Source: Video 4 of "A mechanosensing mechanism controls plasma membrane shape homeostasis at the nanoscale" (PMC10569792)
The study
The authors grow fibroblasts on a stretchable, fibronectin-coated PDMS membrane, stretch them by 5% in all directions for 3 min, then let go, which compresses the cells. They film how the plasma membrane responds and test which proteins are involved.

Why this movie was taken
It follows IRSp53, an I-BAR protein that can sense membrane curvature, together with the membrane. The cell is a mouse embryonic fibroblast from an IRSp53 knockout line in which untagged IRSp53 was put back (IRSp53-/-R), also overexpressing full-length wild-type IRSp53 tagged with EGFP. Top row: mCherry membrane marker (grey). Middle row: IRSp53-EGFP (grey). Bottom row: merge, membrane magenta, IRSp53 green. Left: whole cell; right: magnified view of the red box. The printed label gives the phase (for example Relaxed, Release) and the clock runs from 00:00 to 09:00 min. Live fluorescence, one image every 3 s; refocusing after release takes about 5-10 s. Scale bar 20 µm (left panels).

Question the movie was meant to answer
How do the membrane and IRSp53 signals behave before, during and after stretch, and how do they compare in place and time?

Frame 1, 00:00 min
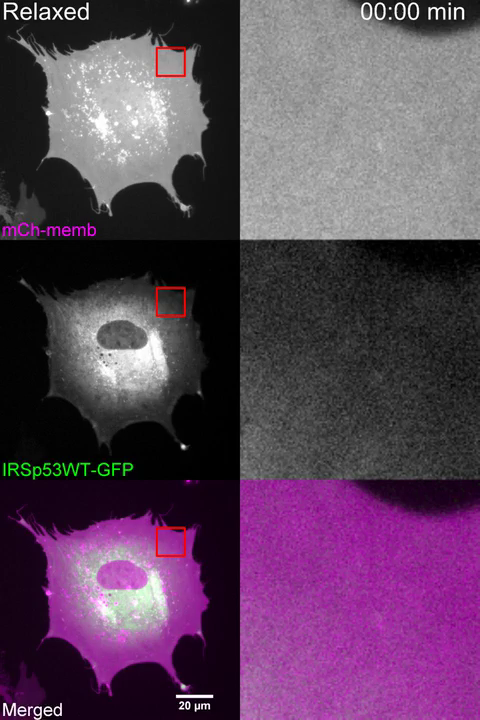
The fibroblast rests in a well-spread state, its plasma membrane flat at this resolution and most of its IRSp53 diffuse. It is anchored to the fibronectin-coated membrane at several points, with concave edges between them that suggest contractile tension. Thin projections fringe one margin, and a few slack ones are curled or looped near other attachments, a small visible membrane reserve. The mCherry membrane marker is even across the thin periphery and nearly smooth in the magnified region. The bright puncta around the nucleus are probably internal membranes such as endosomes and Golgi.

IRSp53-EGFP is excluded from the nucleus and strongest in the thick perinuclear cytoplasm, so much of that brightness probably reflects cell depth and a large overexpressed cytosolic pool. In the magnified region it is dim and diffuse. Elsewhere in the thin periphery, scattered small IRSp53 puncta lie without an obvious membrane partner, and one protrusion tip is much brighter.

In other work, IRSp53's I-BAR domain prefers negatively curved membrane, as inside outward protrusions (PMC4634128), and its SH3 domain recruits actin regulators. Stretch should draw on membrane reserves, and release should leave excess membrane that must be stored and then reabsorbed. The experiment asks whether IRSp53 gathers at such deformations, and whether before, with or after them. The smooth magnified region is the baseline.

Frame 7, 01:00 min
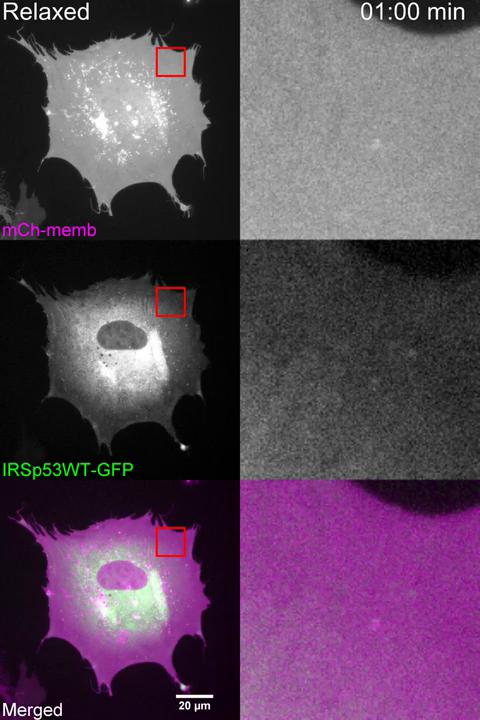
The fibroblast stays at rest for this minute: its outline, attachment points and projections hold, so tension and adhesion appear balanced, and IRSp53 remains mostly diffuse with its perinuclear excess. Inside, the mCherry-positive puncta around the nucleus have partly rearranged, as expected if they are endosomes and other trafficking compartments, although a small focus difference could contribute.

The small IRSp53 puncta in the thin periphery outside the magnified region largely keep their pattern, so they are lasting structures rather than noise. They have no matching membrane spots, and what they are cannot be told here. In the magnified region, a membrane spot that was barely visible at the start is clearer in the otherwise smooth sheet, with a barely detectable IRSp53 spot at the same place; a second weak IRSp53 spot nearby has no clear membrane partner. At this signal level, the overlap does not show that IRSp53 was recruited.

The unstretched cell therefore has a background of IRSp53 puncta and an occasional membrane spot. A response to release would need to pair the two, be more numerous and be timed to the mechanical change.

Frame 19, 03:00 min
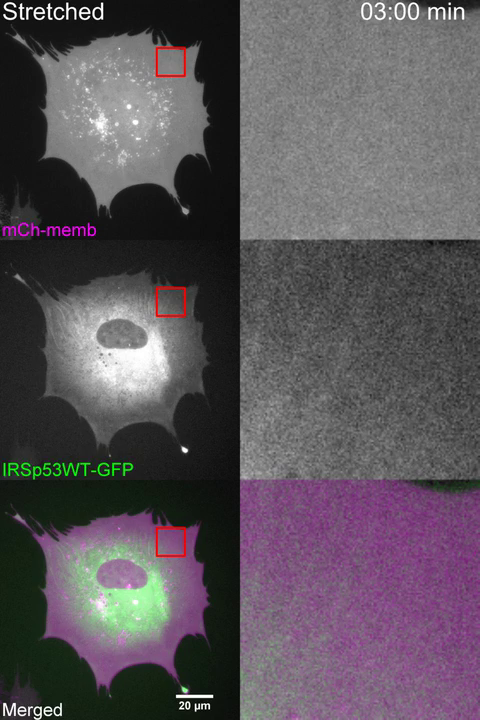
The fibroblast is now stretched through its fibronectin adhesions: landmarks inside it move apart by about 2-3% in each direction, roughly 5% more area, while the main attachments and concave edges hold. Some of the extra surface comes from visible reserves, because the slack, looped projections near the attachments have straightened or disappeared. The rest probably comes from smoothing reserves too small to resolve.

In the magnified region, the membrane is now uniform. The faint membrane spot and the weak IRSp53 spot beside it, which persisted to about 02:00, can no longer be made out. The small IRSp53 puncta elsewhere in the periphery are also lost, and their resting pattern no longer correlates with the image. Tension may have dispersed these clusters, but displacement, a rising noise level or a focus change could also hide them; the perinuclear membrane puncta are dimmer too.

IRSp53 therefore forms no clusters under stretch that can be seen. Its higher diffuse signal is not evidence of recruitment, because the cell-free background rises as well. The fine IRSp53 striations seen near some margins at rest remain, probably following actin bundles, which argues against a complete loss of focus.

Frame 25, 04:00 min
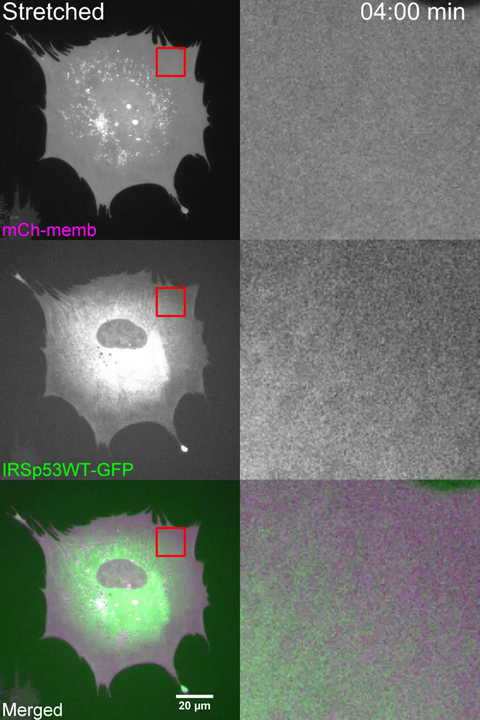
The fibroblast holds its stretched shape through this minute. Its attachment points, concave margins and projections stay essentially in place, so the adhesions bear the sustained load without visible slipping or retraction. In the magnified region the membrane remains smooth, and the faint spot seen before stretch has not returned. This fits a sheet kept flat under tension, although low signal could hide small structures.

IRSp53 still forms no clusters there, so sustained stretch does not visibly gather it in this region. Its apparent brightening is not recruitment, because the cell-free background rises strongly too, probably from display scaling or bleaching correction; the diffuse gradient toward the thick cell centre persists.

In other work, cells under tension flatten caveolae and other folds, and can add membrane by exocytosis. If this cell has adapted that way, which these images cannot show, release would leave it with surplus surface. The smooth, cluster-free state is therefore the reference for release.

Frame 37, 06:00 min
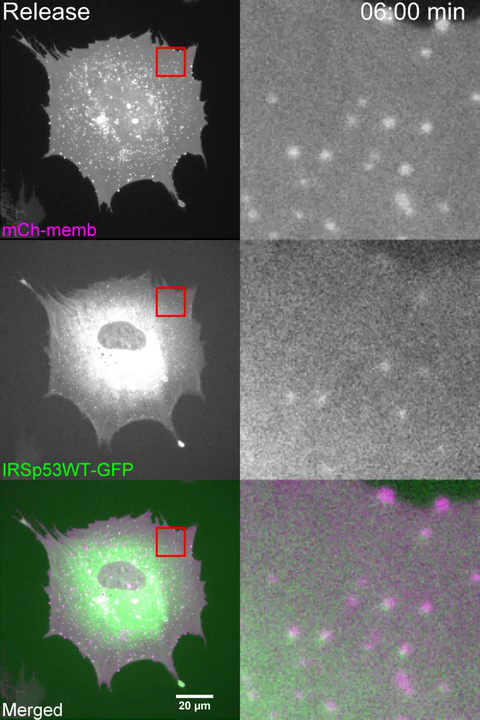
Release has compressed the fibroblast, and its plasma membrane now buckles into many small deformations that store surplus surface. Landmarks inside the cell draw together, its area falling about 8% from the stretched state to slightly below rest, with the main attachments still in place. mCherry-positive spots, about 0.6 µm wide at this resolution, have appeared across the cell and along its edges, about twenty of them in the magnified region, which stayed smooth until late in the stretch. Neither chance vesicle traffic nor refocusing easily explains such a response. In other fibroblast work, release produces membrane reservoirs 0.5-1 µm across on both the ventral and dorsal surfaces (PMC4490354); a view from above cannot show which way these point.

IRSp53 now forms weaker spots at only some of these sites. Several bright membrane spots, including those at the edge, have little or none, so IRSp53 is not simply following membrane amount. Its I-BAR domain is probably binding curved membrane, although cytosol filling a fold could add EGFP signal. The small, uniform offset between paired spots suggests channel misalignment. Many membrane spots without IRSp53 suggest that folding can come first, but the order is not resolved here.

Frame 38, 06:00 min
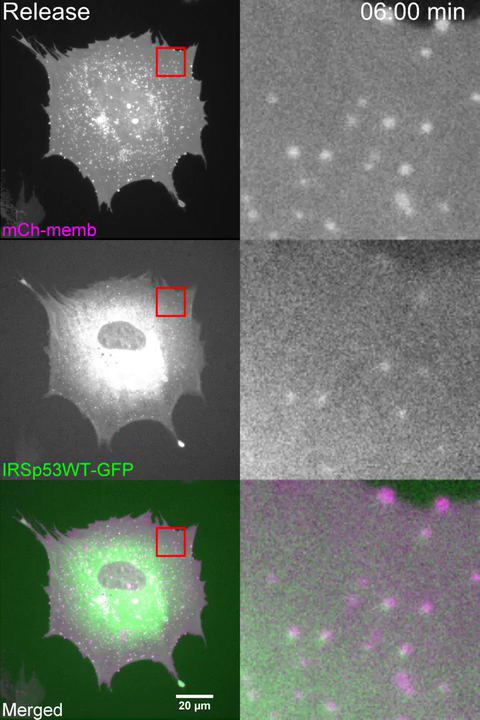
The fibroblast shows no change here: both frames carry the same 06:00 clock and every membrane and IRSp53 spot matches, so this is the same moment just after release. It gives no information on how long the folds last or whether IRSp53 is still arriving.

The shared snapshot does sharpen one point. In the magnified region, the clearest IRSp53 spots each pair with a bright mCherry-positive deformation in the interior of the sheet, while the two large membrane spots on the cell edge have no detectable IRSp53. The deformations therefore differ in IRSp53 content, perhaps in curvature, lipid composition or age, though the weaker EGFP contrast could hide low amounts. If IRSp53 is recruited after folding, more of the existing spots should become positive in later frames. If it only marks a subset, the edge spots should stay negative until they resolve.

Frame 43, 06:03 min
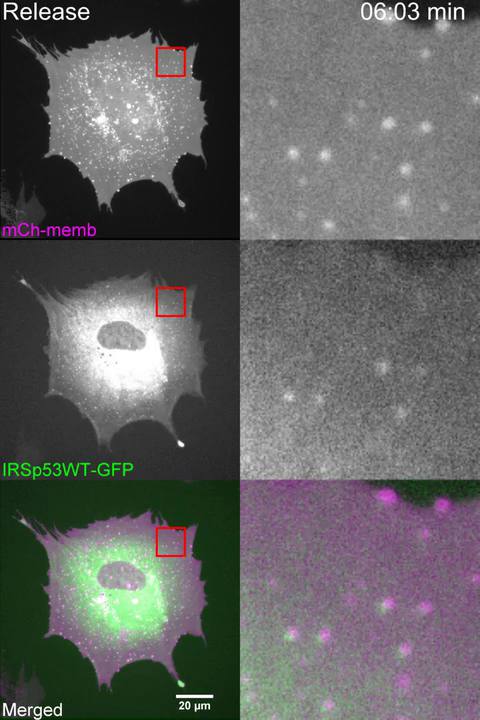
The compressed fibroblast keeps most of its release-induced membrane folds over these 3 s, while a few of the smaller ones may already be flattening. The brighter mCherry-positive spots in the magnified region stay where they were, as expected for deformations anchored in the plasma membrane rather than moving vesicles. A faint pair among them is no longer distinguishable, and the elongated deformation nearby is now dimmer and more compact. This could be early reabsorption of surplus membrane, but one frame step cannot exclude noise or residual refocusing.

IRSp53 stays at the same four clear interior sites. Two look slightly more distinct, but the change is within the noise, and the diffuse and cell-free background has dimmed. No further site clearly becomes positive, and the edge deformations still lack detectable IRSp53. For now this fits IRSp53 marking a subset of folds that lasts longer than one frame, but 3 s is too short to exclude slower recruitment.

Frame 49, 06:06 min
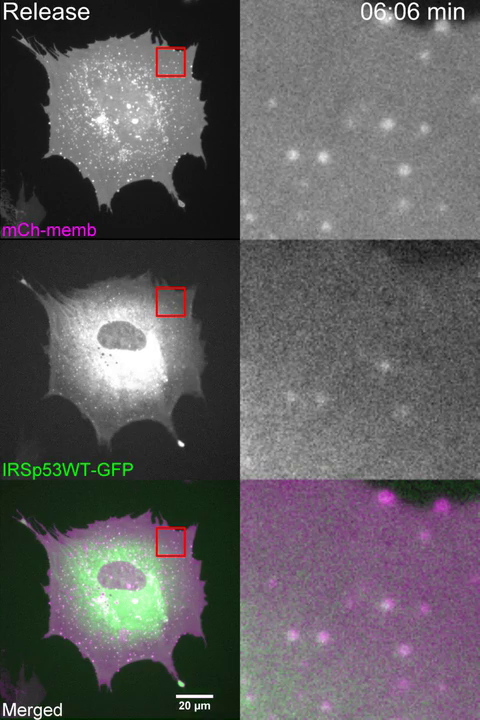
The compressed fibroblast is probably beginning to take its surplus membrane back, and its folds are not all flattening at the same rate. Outline and attachments hold, but in the magnified region several weaker mCherry-positive folds lose contrast: the elongated one dims again, and so does the right-hand neighbour of the brightest interior fold. The elongated fold's second successive loss makes reabsorption somewhat more likely than single-frame noise, although residual refocusing remains possible.

The four folds with clear IRSp53 keep most of their membrane signal. They may be more stable, but they also started among the brightest, so this does not show that IRSp53 protects them. IRSp53 itself is not building up: it weakens at one of the four while the membrane there stays bright, and a very faint signal at the dimming neighbour is lost. IRSp53 might exchange on and off a persisting fold, but the change is close to noise. The edge folds remain without detectable IRSp53.

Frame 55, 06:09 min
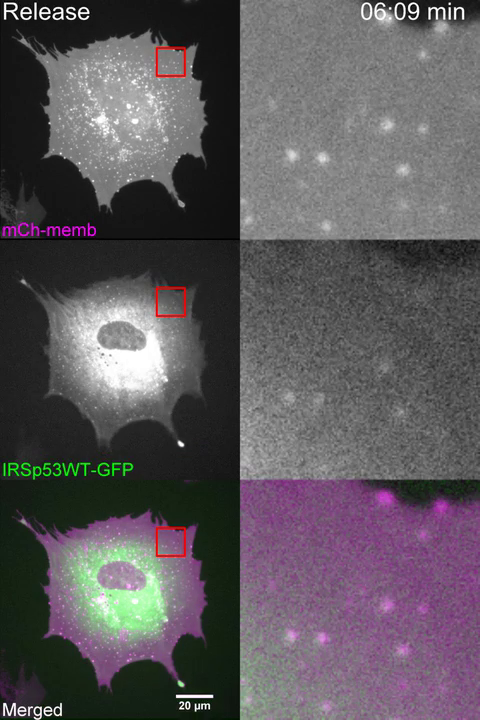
The compressed fibroblast continues to take back surplus membrane, with its weaker folds flattening first. In the magnified region, the faint isolated fold on the side away from the brightest one has nearly merged into the sheet, and the faint fold below the lower bright one dims too. The elongated deformation is now barely traceable. The brightest interior folds and both edge folds stay compact, which argues against a general loss of focus. Strong folds probably hold more membrane and so take longer to flatten, although weak ones also reach the noise level sooner.

IRSp53 stays at the same four folds without a net gain. It drops at the brightest fold, where the membrane signal barely changes, and becomes slightly more distinct at the fold where it was weakest. These opposite changes could be exchange on persisting folds, but equally photon noise, so I would put less weight on the single weakening noted at 06:06. No new fold becomes positive, and the edge folds still lack detectable IRSp53, so progressive recruitment remains unsupported at 9 s.

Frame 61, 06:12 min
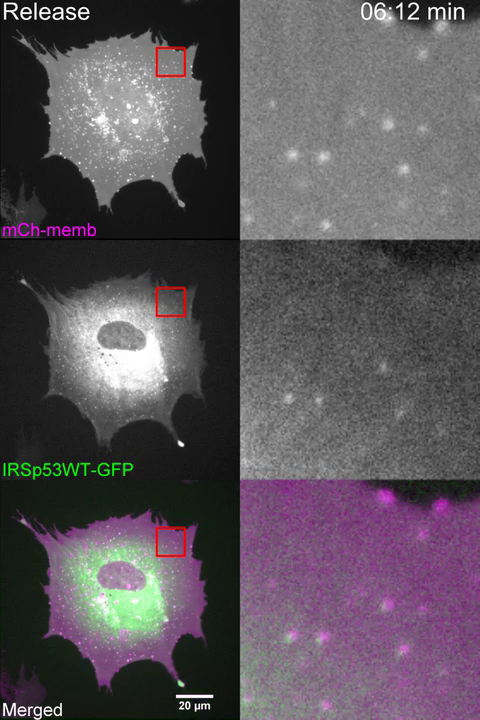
The compressed fibroblast is steadily taking back surplus membrane, while IRSp53 stands out more sharply on three of its main folds. In the magnified region, the IRSp53 signal at the brightest interior fold and at the neighbouring pair tightens from diffuse patches into compact points, while their mCherry signal changes little; the fourth stays weaker. IRSp53 may be concentrating on persisting curved membrane, but sharper focus could do the same, and one time point does not establish accumulation.

Across the thin periphery, membrane signal at folds that appeared on release has dropped by about 20% in 12 s, while the average IRSp53 signal at the same sites, relative to its surroundings, has not fallen. Both channels losing focus would not explain that. The faint isolated fold looks distinct again, but this is within its noise, and the elongated deformation and the right-hand neighbour of the brightest fold keep declining, so early reabsorption is now well supported.

A weak spot beyond the lower bright fold now emerges in both channels, about 1 µm from a small fold that is fading there, so new deformation may still be forming. Both edge folds still lack clear IRSp53. At 12 s, IRSp53 favours a subset of folds.

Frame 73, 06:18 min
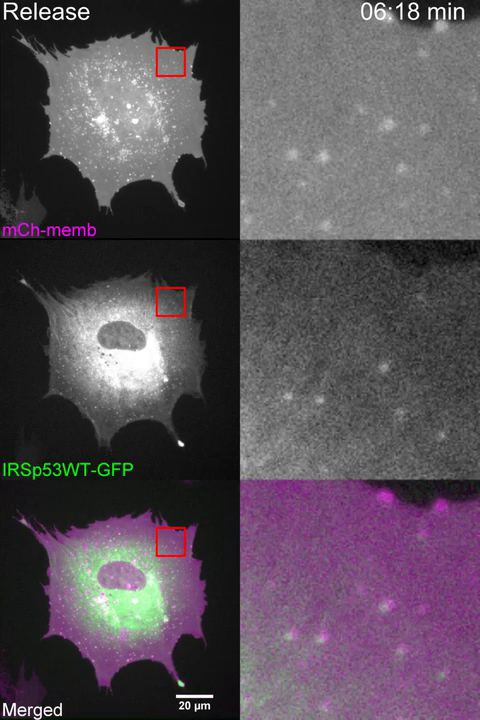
The compressed fibroblast keeps reabsorbing membrane while IRSp53 stays, and it adds IRSp53 at a newly formed deformation. Beyond the lower bright fold, a small fold present since release fades out between 06:00 and 06:18. About 1 µm away, a separate mCherry-positive spot that was weak at 06:12 is distinct at 06:15, and its IRSp53, faint at first, becomes a sharp point at 06:18. Membrane and IRSp53 thus start within one or two images of each other, with IRSp53 reaching its strength about 3 s later, so recruitment probably accompanies or just follows the new curvature. A second fold, just inside the cell edge, regains the IRSp53 it carried at release.

Membrane signal falls at the four main folds, and across the periphery it is now down by roughly 40%, while IRSp53 at the same sites holds. Sharper focus or cytosol filling a fold would not easily produce these opposite trends, so binding of IRSp53 to membrane that stays curved is more likely, although a focus offset between channels could contribute.

Both large edge folds still lack clear IRSp53. Its recruitment therefore varies between deformations.

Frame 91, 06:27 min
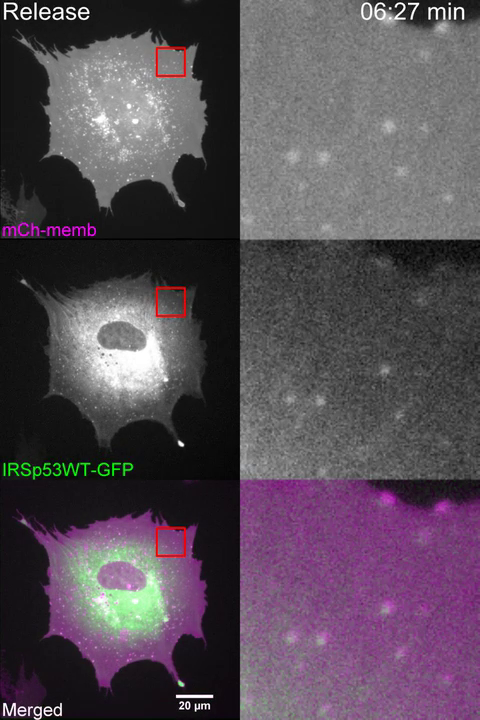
The compressed fibroblast has now taken back about half of its fold membrane, yet the folds keep their IRSp53. Across the thin periphery, the average membrane signal at release-induced folds has halved by about 06:27, while IRSp53 at the same sites is as strong as at 06:00. In the magnified region, the faint isolated fold and the remnant of the elongated deformation sink into the sheet, and the right-hand neighbour of the brightest fold has lost most of its signal. The bright folds stay compact, so this is not simple defocus. IRSp53 remains at the same four folds, fluctuating without clear net gain, so its ratio to membrane rises. It could be concentrating as each fold shrinks or simply leaving late.

The new spot beyond the lower bright fold persists: its membrane stays distinct and even strengthens from 06:24, while its IRSp53 drops after 06:18 but remains weakly above background. The fold just inside the edge carries more IRSp53 than at 06:12, although its membrane keeps fading. One large edge fold now gains an IRSp53 patch, first hinted at 06:24, so edge folds are late rather than strictly excluded.

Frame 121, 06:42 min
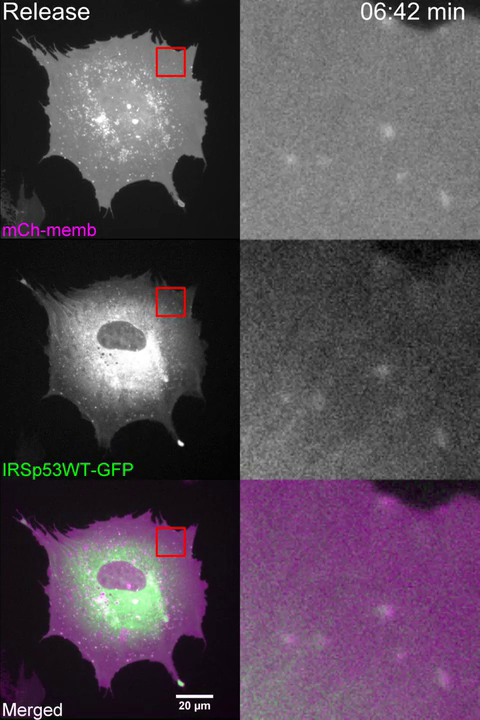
The compressed fibroblast is now reabsorbing folds that carry IRSp53, so bound IRSp53 does not by itself keep a fold standing. Cell-wide, less than a third of the initial fold membrane signal remains, while IRSp53 at those sites has not yet clearly dropped. In the magnified region, membrane at the neighbouring pair fades over about 15 s, one member almost completely, while its IRSp53 loosens from a point into a broad weak patch. The protein probably disperses as curvature is lost, with some lingering after the membrane signal falls. The lower bright fold weakens in both channels, the fold just inside the edge flattens, and both edge folds lose contrast, although one keeps the IRSp53 it gained late. The brightest fold remains compact, arguing against simple defocus.

The new deformation beyond the lower bright fold goes the other way. Its IRSp53 strengthens by 06:30 and is already elongated, and its membrane elongates from about 06:36. IRSp53 may be helping shape it, but growing curvature below the mCherry contrast could equally recruit the protein.

The cell's free margins are also creeping outward: projected area is up by about 2% since release, so some surplus membrane may be going into renewed spreading.

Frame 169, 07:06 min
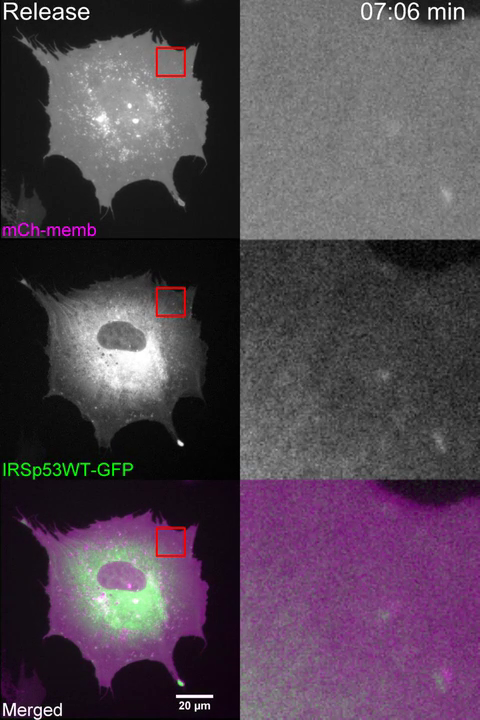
The compressed fibroblast has now reabsorbed most of its folds about a minute after release: across the periphery roughly 15% of their initial membrane signal remains, while about half of their IRSp53 signal does. IRSp53 therefore leaves later than the membrane surplus on average. In the magnified region, the neighbouring pair merges into the sheet by about 06:54, losing most of its IRSp53 over the same period. The edge folds flatten, and the IRSp53 patch there disperses shortly after. The lower bright fold follows by about 07:06, leaving at most a faint IRSp53 haze. At the brightest fold, membrane drops to a faint blur while a compact, weaker IRSp53 point remains, perhaps on residual curvature or a small actin structure, although unequal channel contrast could contribute.

The late-forming deformation stays bright, with IRSp53 sharpening into a short rod along it; this argues against defocus alone. Here IRSp53 could be supporting a local actin-based structure, but actin is not imaged.

Meanwhile the free side margin fills in between its small projections, and the cell's projected area is back to its resting value. The interior has not expanded, so this is active-looking spreading at the edge.

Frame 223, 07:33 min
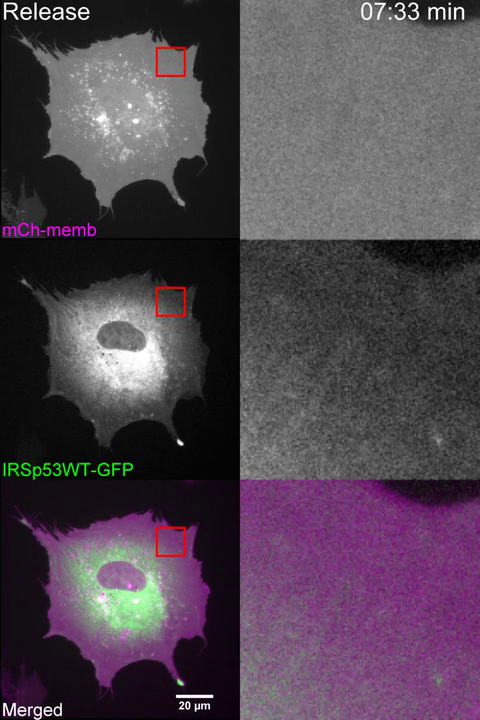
The compressed fibroblast has now reabsorbed nearly all visible folds in the magnified region, so about 90 s after release its membrane is almost as smooth as under stretch. The brightest fold's faint membrane blur is last seen around 07:18, and its IRSp53 point loosens and disappears by about 07:27, so any lag there is short.

The late-forming deformation shows a clearer difference. Its membrane fades from 07:06 to less than half its signal by 07:27, leaving a spot that is barely above the noise, while its IRSp53 shrinks from a rod to a compact point without losing strength through 07:33. Sharp IRSp53 here, and internal puncta that remain distinct, argue against defocus. IRSp53 is probably held on this residual curvature, or by actin regulators bound through its SH3 domain, though actin is not imaged. The shrinking rod gives no sign of a growing protrusion.

The cell is also spreading. Its margin advances into the concave bay between two neighbouring attachments and smooths along the adjacent side, and its projected area now slightly exceeds the resting value. Surplus membrane taken back from the folds could supply this new edge, although that transfer is not shown.

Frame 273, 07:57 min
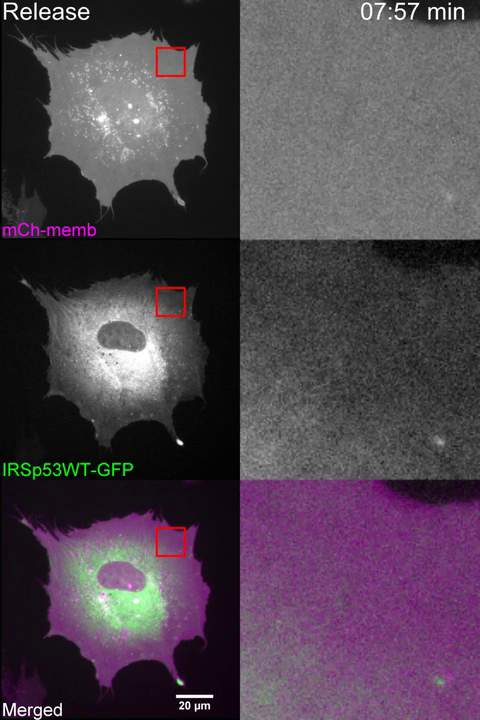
The compressed fibroblast keeps IRSp53 at one site in the magnified region, the late-forming deformation, and now adds to it, while the rest of that sheet stays smooth. The IRSp53 point holds its place and strength after 07:33, then rises by roughly 40% at about 07:51 and is brightest and most compact between then and 07:57. The paired mCherry spot, weakest around 07:42, brightens again from 07:51 and is still climbing at 07:57, with the same small channel offset seen in earlier pairs.

Residual curvature therefore persists here and is being rebuilt. IRSp53 reaches its high level slightly before the membrane does, so the protein may be stabilising or rebuilding the deformation, perhaps through actin regulators it is known to bind. Unequal contrast between channels could also create that order, and this is one site with no actin imaging. No other former fold in the magnified region regains IRSp53, so this is a local response rather than renewed buckling.

Elsewhere the margin continues to push slowly into the concave bay, its smooth arc becoming angular, as expected of small protrusions along a free edge.

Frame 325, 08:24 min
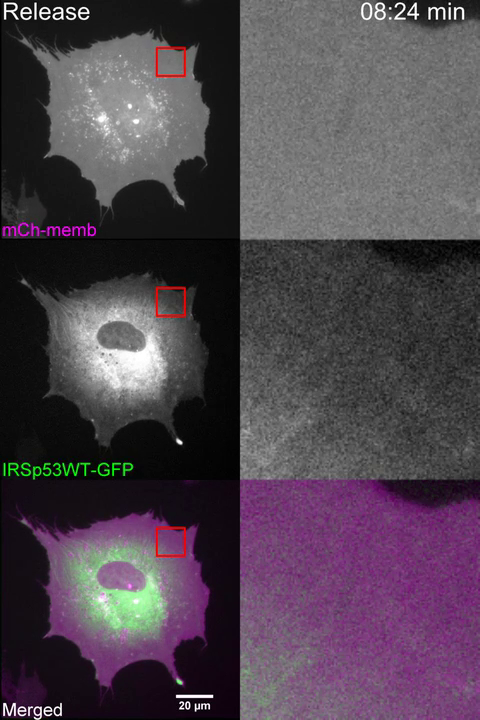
The compressed fibroblast now loses its last compact IRSp53 focus in the magnified region, so the reinforcement at the late-forming deformation was temporary. The membrane there peaks at 08:00-08:03, a few seconds after IRSp53 did, and then both decline: IRSp53 is still a clear point at 08:09, about half its peak, and is no longer compact by 08:15. The membrane spot fades over nearly the same time. IRSp53 thus rises and falls slightly ahead of the membrane here, which fits a role in shaping the deformation but, from one site at 3 s sampling, does not prove it. No lasting structure followed.

As the point disperses, a short streak extends from it in both channels, clearest at 08:15-08:21 and fainter by 08:24. It stands above the noise and is probably a shallow membrane ridge or small ruffle with IRSp53 along it. Faint IRSp53 striations appear toward the thick cell centre, perhaps along actin bundles, though a slight focus change could reveal them.

IRSp53 stays bright at a protrusion tip elsewhere, so its loss here is local. The advanced margin in the concave bay is kept.

